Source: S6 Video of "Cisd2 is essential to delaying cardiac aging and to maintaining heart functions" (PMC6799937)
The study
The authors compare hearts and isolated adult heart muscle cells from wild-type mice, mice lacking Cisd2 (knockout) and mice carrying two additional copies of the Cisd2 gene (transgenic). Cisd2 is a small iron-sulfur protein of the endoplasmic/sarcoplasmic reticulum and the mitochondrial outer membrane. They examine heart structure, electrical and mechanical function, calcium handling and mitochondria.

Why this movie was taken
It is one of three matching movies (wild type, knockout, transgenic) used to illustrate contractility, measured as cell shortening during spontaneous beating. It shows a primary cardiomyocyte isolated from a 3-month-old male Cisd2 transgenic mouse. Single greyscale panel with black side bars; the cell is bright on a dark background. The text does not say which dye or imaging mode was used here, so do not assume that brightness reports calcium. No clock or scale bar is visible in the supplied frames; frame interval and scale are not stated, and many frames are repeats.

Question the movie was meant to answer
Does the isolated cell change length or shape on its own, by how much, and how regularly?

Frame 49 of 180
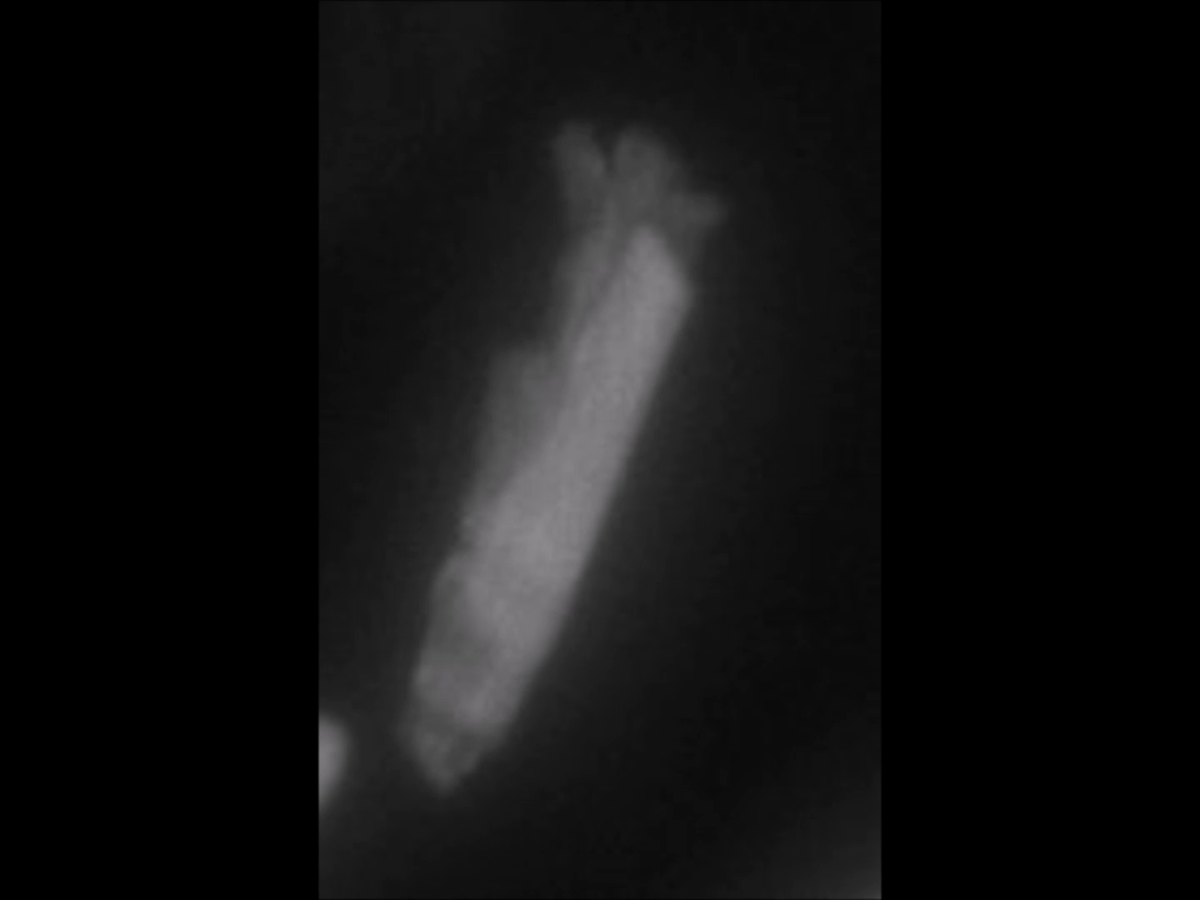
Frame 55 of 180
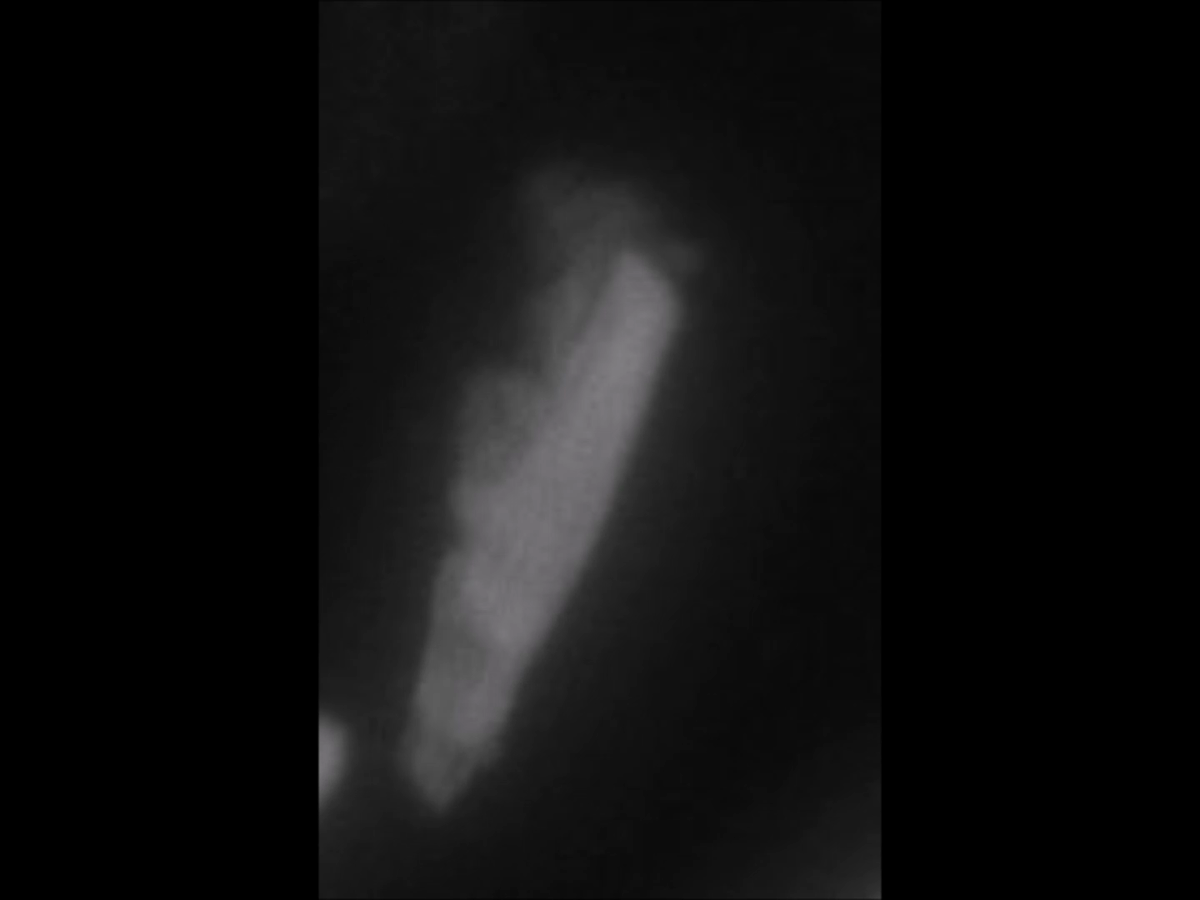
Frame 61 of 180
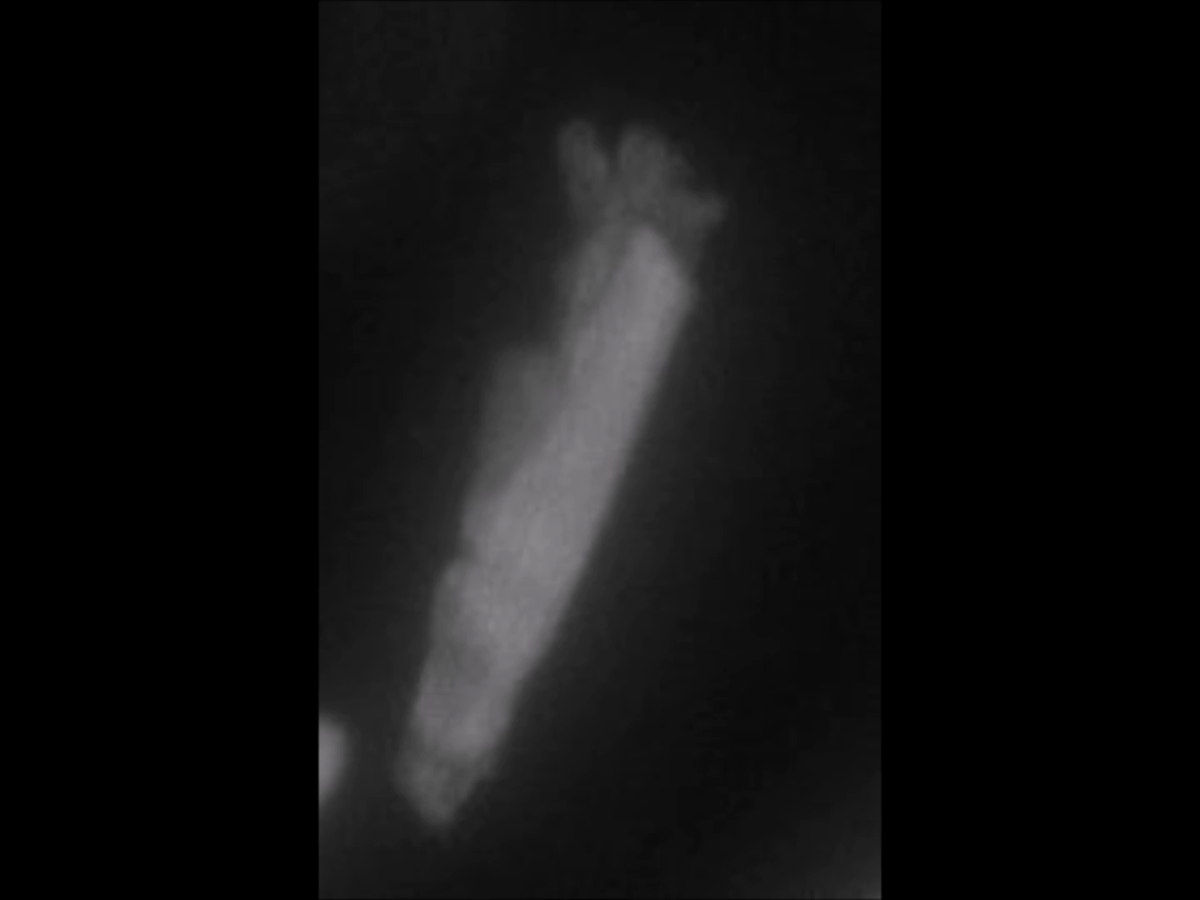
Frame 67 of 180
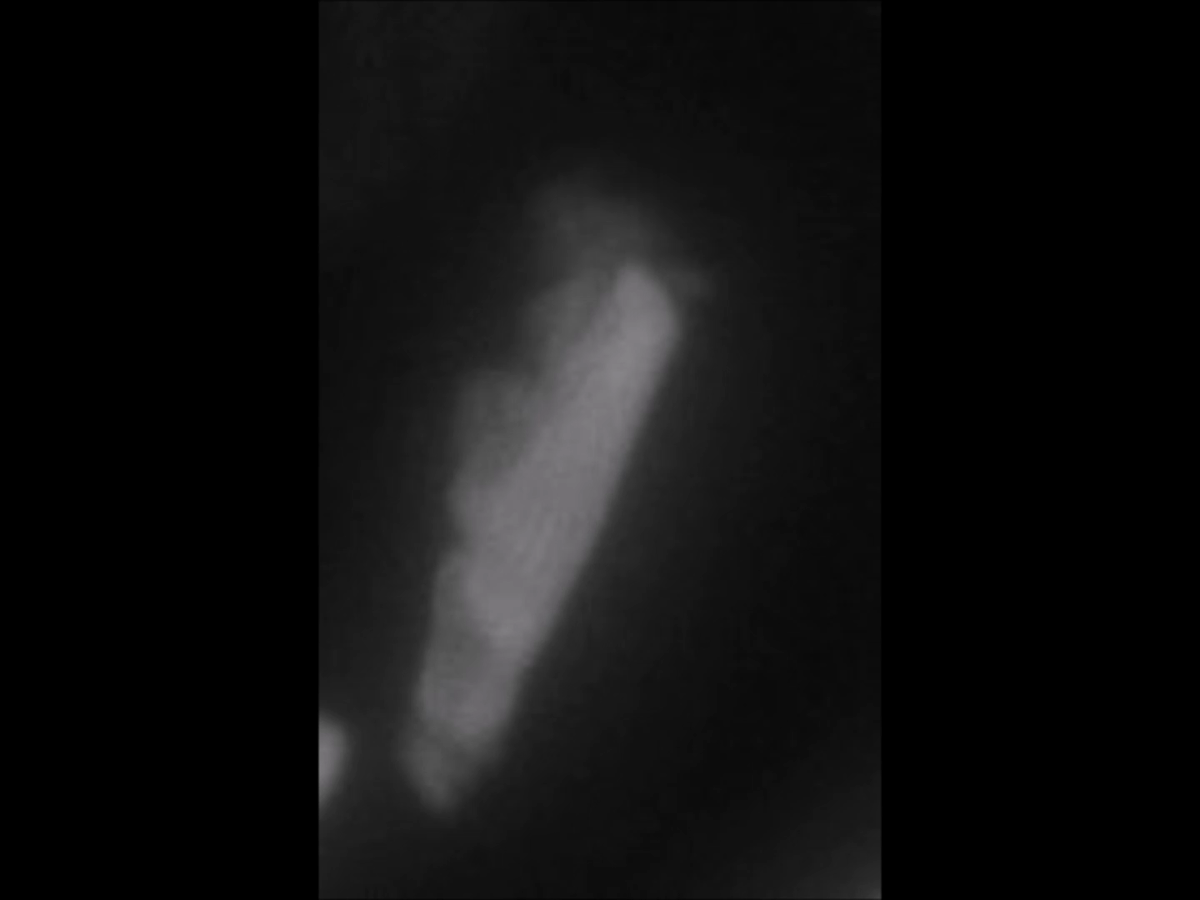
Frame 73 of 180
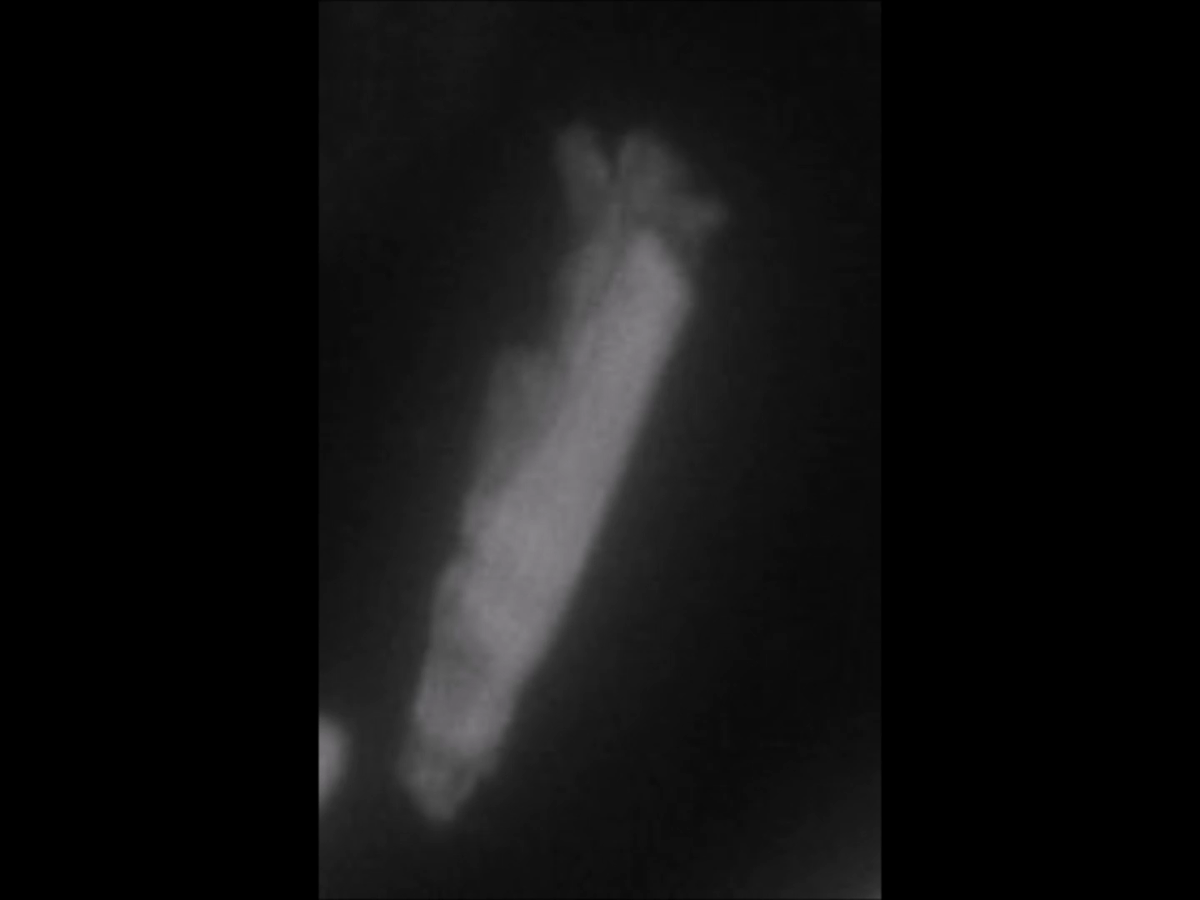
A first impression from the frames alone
Contraction is handed from one half of the rod to the other. At 49 the unforked half is short. By 55 it has lengthened while the lobe-side half shortens and bulges, and by 61 both are long. A weaker version runs from 79 to 91. Nearly unchanged total length hides this activity, so a tip-to-tip shortening measure would understate how much the cell is working. In other cardiomyocyte work, calcium waves and unsynchronised release activate myofilaments unevenly. Here a wave, separate release sites and unequal load all remain possible.

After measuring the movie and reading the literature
Opposite halves of a heart cell shorten unevenly
In this movie of one isolated mouse heart cell, 7 of 16 images from its active spell show one half clearly more shortened than the other, but the images are too sparse to show that contraction passes from one half to the other within a beat.

The hand-over in time is not established. A permutation test of the order gives p = 0.09, the interval between images is unknown, and there is no calcium signal. What is seen is that one cell contracts unevenly.

An unpaced heart muscle cell beats by releasing stored calcium. If release starts in one place, one part can shorten before another. The movie contains only 30 different images, each held for six frames. At frame 49 the unforked end is shortened by 13.5% and the lobe-side part by 4.7%; in the next image the figures are 5.1% and 11.9%, and one image later both are near rest. Over the active spell, 7 of 16 images show a difference above 5%, two favouring the lower half and five the upper. In 6 of these 7 the more shortened half is also wider, which tilt would not be expected to produce. The fork folds and blurs, so its length should not be trusted.

Several results go against the original wording. Total length falls from 725 to 672 and then 638 pixels before recovering to 714, so a tip-to-tip measure sees the event. At 55 the lower end has recovered only about half way by its outline, and hardly at all by optical flow. The second example is not weaker, and at 79 the fork is folded as well as the lower end shortened. Both lower-dominant images are followed by an upper-dominant one, but 3 of 5 upper-dominant images have no such predecessor. Lead-lag correlation shows no consistent direction. Images 49 and 55 may belong to different beats.

The single wild-type cell has a weak shift in balance between its ends, and the single knockout cell has none, so nothing can be said about genotype. The paper's calcium movies show partial-cell brightening, but slow raster scanning of a cell-wide signal could create it. Whether waves, separate release sites or unequal load cause the unevenness is untested.

Fig 4F-G, which shows this experiment, reports only whole-cell shortening, and no returned text passage treats regional contraction. The nearest paper opened describes calcium waves with oscillatory contraction inside single rat myocytes; another cites dyssynchronous calcium handling linked to non-uniform relengthening. What remains new is only a segmental measurement of this cell. I judge it ordinary uneven spontaneous contraction with an unproven sequence. Timed regional sarcomere tracking with calcium imaging would settle it.

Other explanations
(1) Separate beats caught at different phases or sites and read as a hand-over (about 45%; compatible with the main explanation). For: images decorrelated (lag-1 -0.32); interval unknown; Fura-2 calcium measurements in this paper were at 2-s intervals, though the text does not tie that to S6; Fig 4A shows roughly 4 calcium peaks in 5 s; 25, 67 and 109 lack a lower-dominant predecessor. Against: 2 of 2 lower-dominant images followed by upper-dominant (p = 0.09).
(2) Unequal load, adhesion or damage at the ends with simultaneous activation (about 15%). For: the ends move most in all three genotypes; the fork is torn or branched. Against: fixed load alone should not switch dominance.
(3) Two overlapping cells contracting separately (about 10%). For: the lobe and fork lie in a dimmer layer beside the bright rod. Against: the rod outline itself changes width; not separately segmented, so not excluded.
(4) Tilt or focus (about 5% for the rod at 49/55, higher for the fork). For: the fork blurs and folds sideways. Against: local shortening comes with local widening; rod landmarks match at NCC 0.86-0.98 in 49 and 55.
(5) Row-by-row scan artefact (about 5%). A slow scan during a beat would contract half the picture. Against: the fork is smeared as by exposure, and the halo looks widefield; the imaging mode is not stated.

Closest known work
Nearest opened: PMC9842683 (passages). In saponin-permeabilised perfused rat hearts, calcium waves run uni- or bidirectionally within single myocytes at 117.8 um/s with oscillatory contractions. Same: wave-like activity within one myocyte. Differs: injured cells in tissue, calcium imaged.
PMC4290493 (opened, passages): cites dyssynchronous calcium release and removal within one myocyte, linked to contractile dysfunction and non-uniform sarcomere relengthening; measures calcium dyssynchrony in mouse heart. Differs: contraction blocked.
PMC6799937 (source; passages and Fig 4 opened): same cell, whole-cell shortening only.
PMC6062622 (opened, passages): spontaneous calcium waves and their synchronisation in rat trabeculae; multicellular.
PMC7758443 (opened, passages): model linking calcium waves and strain.
PMC9013801 (abstract opening only): sarcomere length variability in guinea-pig myocytes. PMC5852542 (abstract opening only): spontaneous waves in rat myocytes.
Left as new: only the segmental measurement of this one Cisd2-transgenic cell; no paper found by the searches reports that, and the kind of event is known.

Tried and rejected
Tilt or focus as the whole cause: disfavoured for the rod by local width gain, not excluded for the fork.
Brightness as an inverse calcium readout: cell brightness is about 15-20% higher once beating stops at 121, while the neighbouring blob and background change little. But the upper/lower brightness ratio only loosely tracks the strain difference (r = 0.43) and there is no selective dimming in the shortened half at 49, so it is not used. The integrated-intensity correlations (about 0.8) are partly circular because they use the same landmarks.
S3/S1 calcium "hand-over" as proof of waves: rejected; raster scanning of a cell-wide transient would also give complementary images.
Optical flow in the featureless WT and KO cell interiors: unreliable, replaced by landmarks.
Lead-lag correlation: +0.39 with lower leading by one image, but -0.40 at minus one and +0.59 at minus two on 16 images; no consistent lead.
Correction to my first version: 97 is not upper-dominant by the 5% rule (difference 4.0%); 109 is.

